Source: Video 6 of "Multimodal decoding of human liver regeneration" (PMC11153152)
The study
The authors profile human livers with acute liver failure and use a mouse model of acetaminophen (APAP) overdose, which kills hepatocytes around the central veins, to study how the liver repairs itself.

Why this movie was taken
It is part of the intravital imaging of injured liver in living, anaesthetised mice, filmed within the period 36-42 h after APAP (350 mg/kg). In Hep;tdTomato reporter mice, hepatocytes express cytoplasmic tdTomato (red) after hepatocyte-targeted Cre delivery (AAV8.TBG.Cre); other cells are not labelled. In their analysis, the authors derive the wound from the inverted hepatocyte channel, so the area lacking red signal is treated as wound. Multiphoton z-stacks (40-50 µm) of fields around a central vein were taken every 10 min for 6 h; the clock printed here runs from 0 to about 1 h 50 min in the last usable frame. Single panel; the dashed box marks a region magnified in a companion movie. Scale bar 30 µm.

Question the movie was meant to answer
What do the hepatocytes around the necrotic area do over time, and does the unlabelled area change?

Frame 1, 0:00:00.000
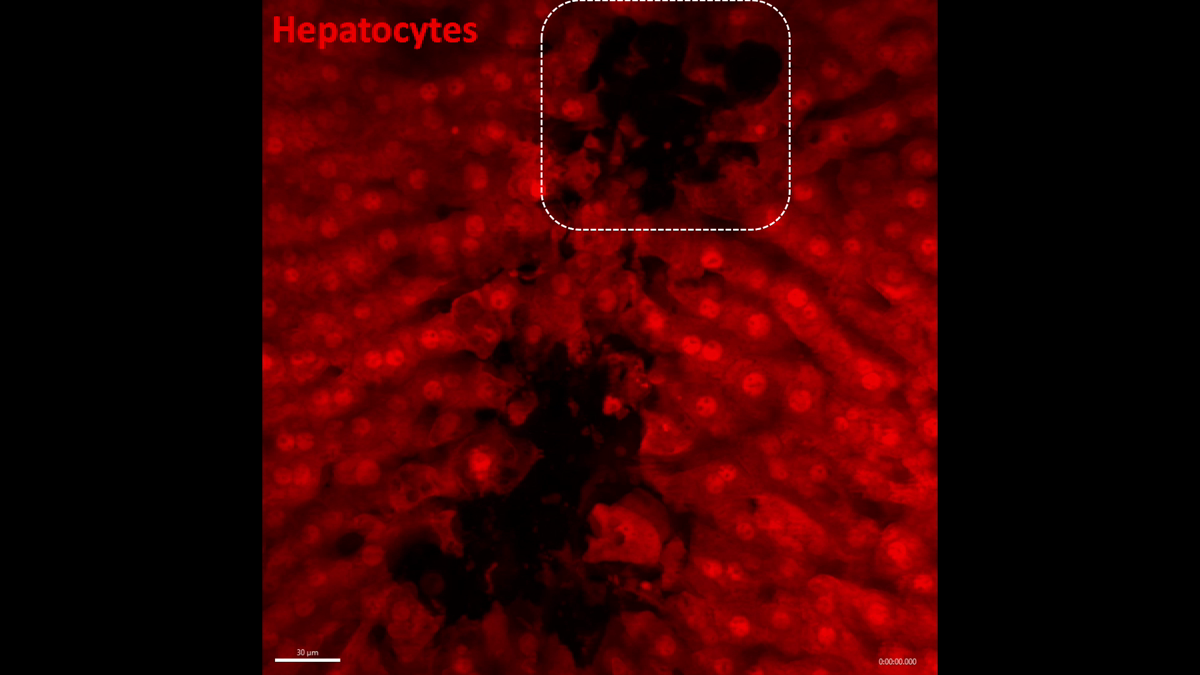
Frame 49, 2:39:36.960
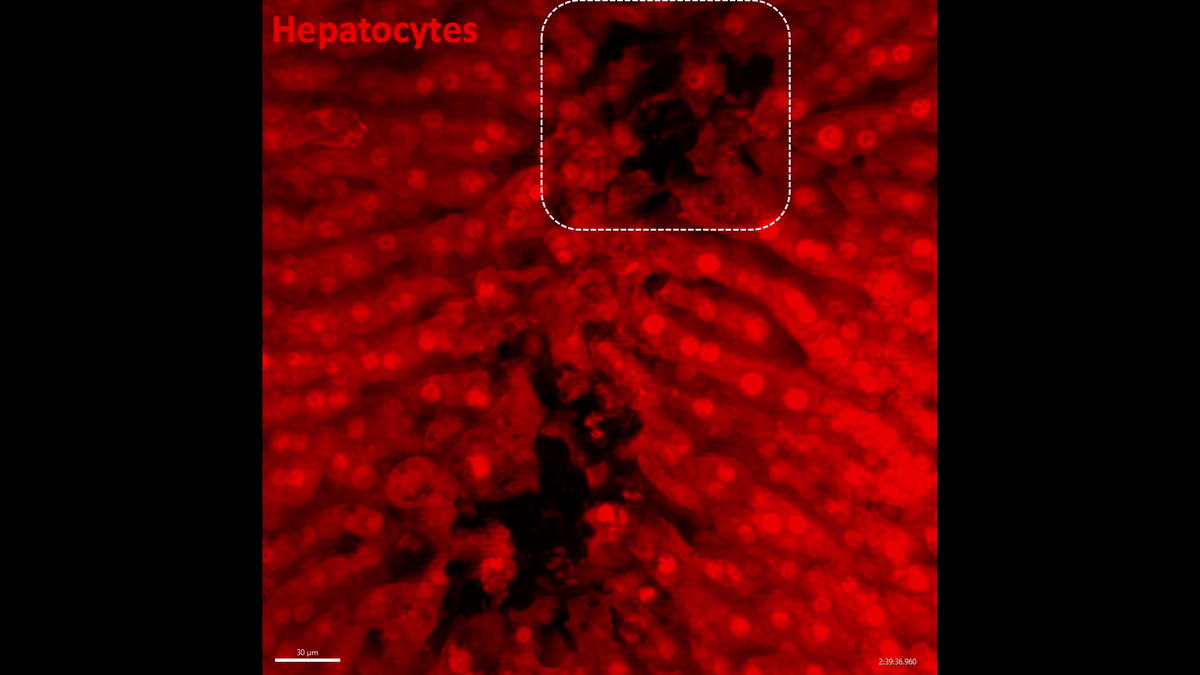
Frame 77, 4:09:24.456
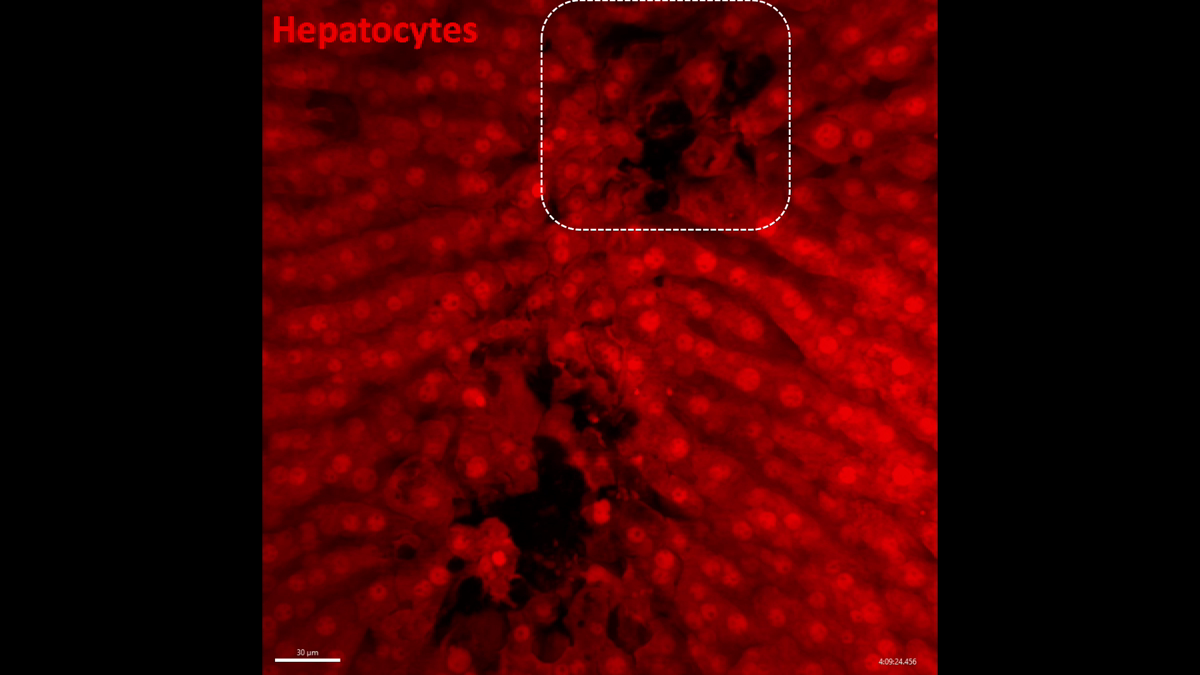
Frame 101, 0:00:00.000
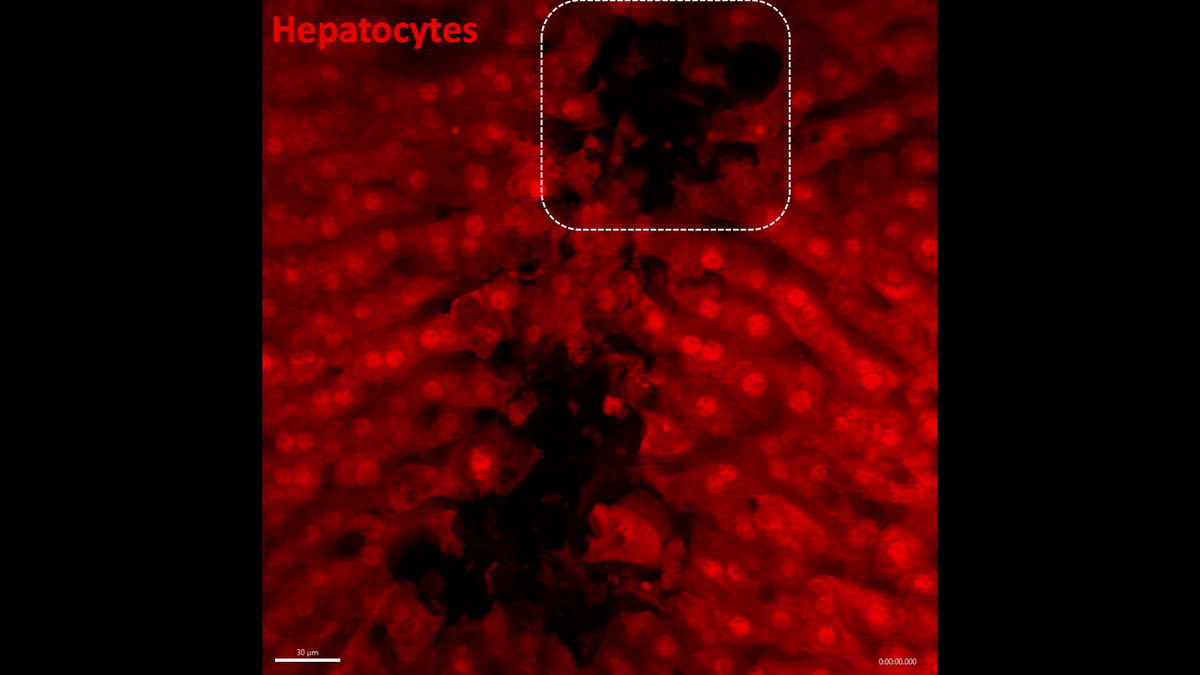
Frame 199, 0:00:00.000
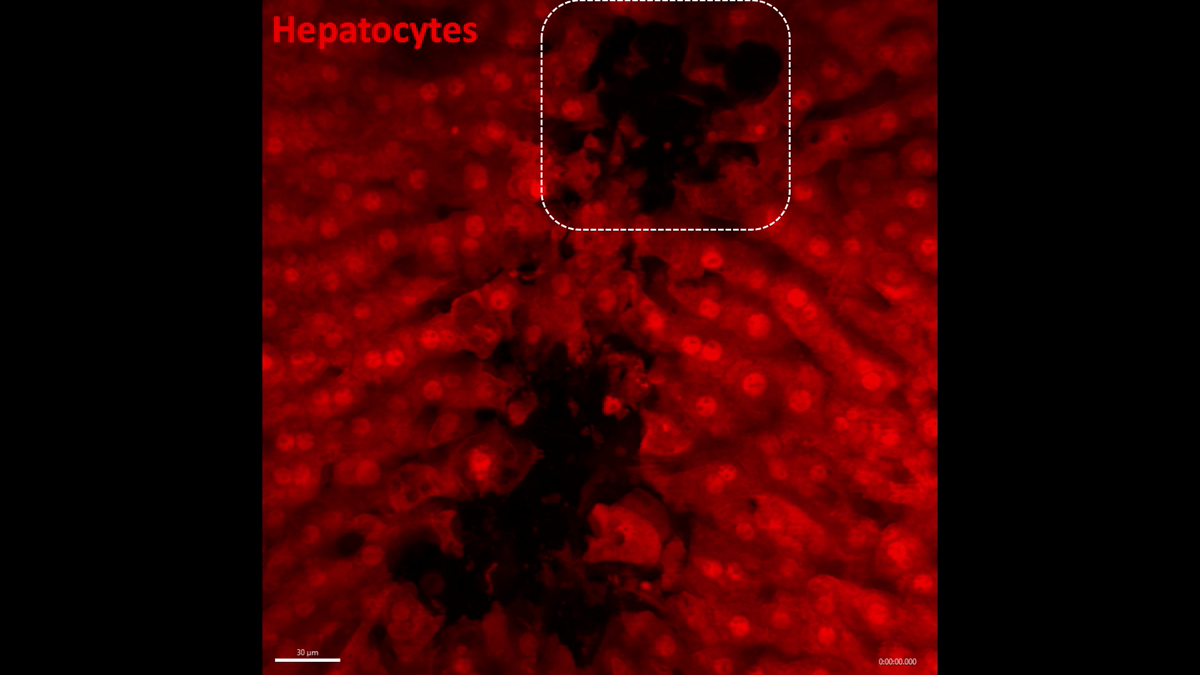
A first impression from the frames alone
The ragged hepatocyte leaves a faint trace at its nuclear position long before its cytoplasm appears, then brightens while nearby tissue dims. Seen in the kymograph: a faint labelled line lies at the later nuclear position from early in every pass, while the space around it is dark. Labelled cytoplasm then appears on both sides of it at about 2 h. Around 2 h 45 min the tissue at the far end of the line drops abruptly in signal, but this cell does not, and it ends brighter than its neighbours. Inference: the faint trace suggests the cell was already there, out of focus or with very little cytoplasm in the plane, rather than crawling in sideways. Its later brightness could mean a thicker or contracted cell, higher reporter content, or simply better focus. This bears on whether the largest apparent filling on this side is migration.

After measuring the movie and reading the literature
One liver cell surfaces into focus
In one film of a healing mouse liver, one liver cell that seems to fill part of the wound probably came into the imaged slice from above or below rather than crawling in from the side, because it appears in place, edge first and nucleus last; no depth view is available to prove it.

The decisive test, a side view through the original z-stack, cannot be run on this movie. What follows concerns one cell in one field.

A ragged hepatocyte fills part of the lower-left side of the wound. The first reader suspected it was already there, out of focus. That is probably right; the claim about its brightness is not.

At the start, a small labelled crescent sits in the dark gap. It is about 8 µm from the later nuclear position and becomes the lower-left rim of the cell. It stays still for an hour. A very faint haze covers the future cell body at most early times, though not at 20 min. Isolated bumps follow, cytoplasm joins them at 120 min, and the nucleus is sharp only by about 200 min. After 120 min the centroid moves less than 3 µm. A crawling cell should show an advancing edge and travelling nucleus; an object entering an optical slice shows its edge first and nucleus last, in place. This cell does the latter.

Why it enters is less certain. Intact plates far from the wound change texture on the same schedule. After registration, brightness normalisation and detrending, their ten-minute steps follow the cell's at r=0.76, against at most 0.32 in time-shifted controls, and 39 of 40 far tiles are positive. That suggests a depth shift shared by the field despite drift correction in Methods. But the link rests on a few jumps: without the three largest cell steps it falls to r=0.24, not significant. Field brightness follows the cell too, leaving r=0.53 when removed. Tissue near the wound also changes more than far tissue. Real axial movement of this cell, or contraction of the tissue, is not excluded.

The supposed resistance to dimming is wrong. At 160-170 min the whole field dims in a smooth gradient; the cell falls to 0.71, local plates to 0.69-0.72. It ends brighter than its near neighbours but only at the 63rd percentile of the field.

I do not extend this to wound closure. Dark area in the view shrinks by 56-80%, more than the roughly 10-27% volume losses in Extended Data Fig. 8g, but area and volume differ. And 93-95% of newly filled pixels lie within 4 µm of existing tissue, which fits sheet advance as well as a depth shift.

It did not repeat in the one independent movie of the same period (Video 9); Video 7 is the same field. False movement from axial motion is known (PMC7187339).

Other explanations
1. Lateral crawl from the left or lower plate: about 12%. For: hazy left lobe joins the left plate; hepatocytes are reported to migrate; most gap filling in the field is contiguous with existing tissue (see tried_and_rejected). Against: no advancing edge or travelling nucleus for this cell.
2. Real axial movement or bulging of this cell, not shared by the field: about 25%, a form of axial entry. For: near-gap change exceeds far change; the cell's 110-120 min step exceeds the field's; the shared-step test weakens without three steps. Against: 39 of 40 far tiles positive; cell and both sides step back together at 130-140 min.
3. Whole-tissue deformation by contraction: not separable from a stage or slice shift in a single slice; it overlaps the shared-shift cause.
4. Crescent is separate debris: about 15%. For: bright debris occurs in the gap. Against: fixed for 110 min, then brightens and merges into the cell rim. Entry in depth would still stand.
5. Rising reporter or contraction explains brightness: about 10%, not directly tested. It dims like its neighbours and was already brighter at 160 min; focus or ordinary reporter variation suffices.
6. Display or laser change makes the cell appear: unlikely, under 5%; field median rises 94 to 122 while the nuclear ROI rises 21 to 181.

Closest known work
PMC7187339 (passages opened) is nearest: a review stating that XY or axial disturbances give false impressions of movement in multiphoton intravital imaging. Same kind of effect. Left as new: only its probable application to one cell in this movie. PMC11153152 (source, opened): same movie read as collective migration; no depth test of Video 6 found. PMC10378165 (passages opened): necrotic liver lesions squeezed by stellate-cell contraction; relevant to the deformation rival, different injury, no live hepatocyte tracking in the passages read. PMC7318612 (not opened): z-motion correction in brain. Searches 22, 23, 32, 33, 37 showed no report of this re-reading.

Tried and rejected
Claim that much of the wound closure in the movie is a depth change: dropped. Only 6.9% (lower gap) and 5.1% (upper gap) of newly filled pixels lie more than 4 µm from tissue present 10 min before. Filling is mostly contiguous, as sheet advance predicts; a depth shift across sloping gap walls would look the same, so the test does not separate them.
In-place nuclei in the gap: 37 bright tracks begin inside the initial gap after 60 min, 37 of 37 with net movement under 8 µm (0.5-7.6), but linking is limited to 10 px per step and the detector includes debris, so this is not a count of cells.
Row-comb index for scan-time motion: not distinct from the dark-gap baseline, so the visible stripes are not used as evidence.
Refocus at 170 min: rejected. Lateral jitter as common driver: r=0.12. Raw nuclear turnover: detection alone loses about 13% per step. Disc brightness of the Video 7 cell: only a modest rise that later falls, does not support a repeat by itself.

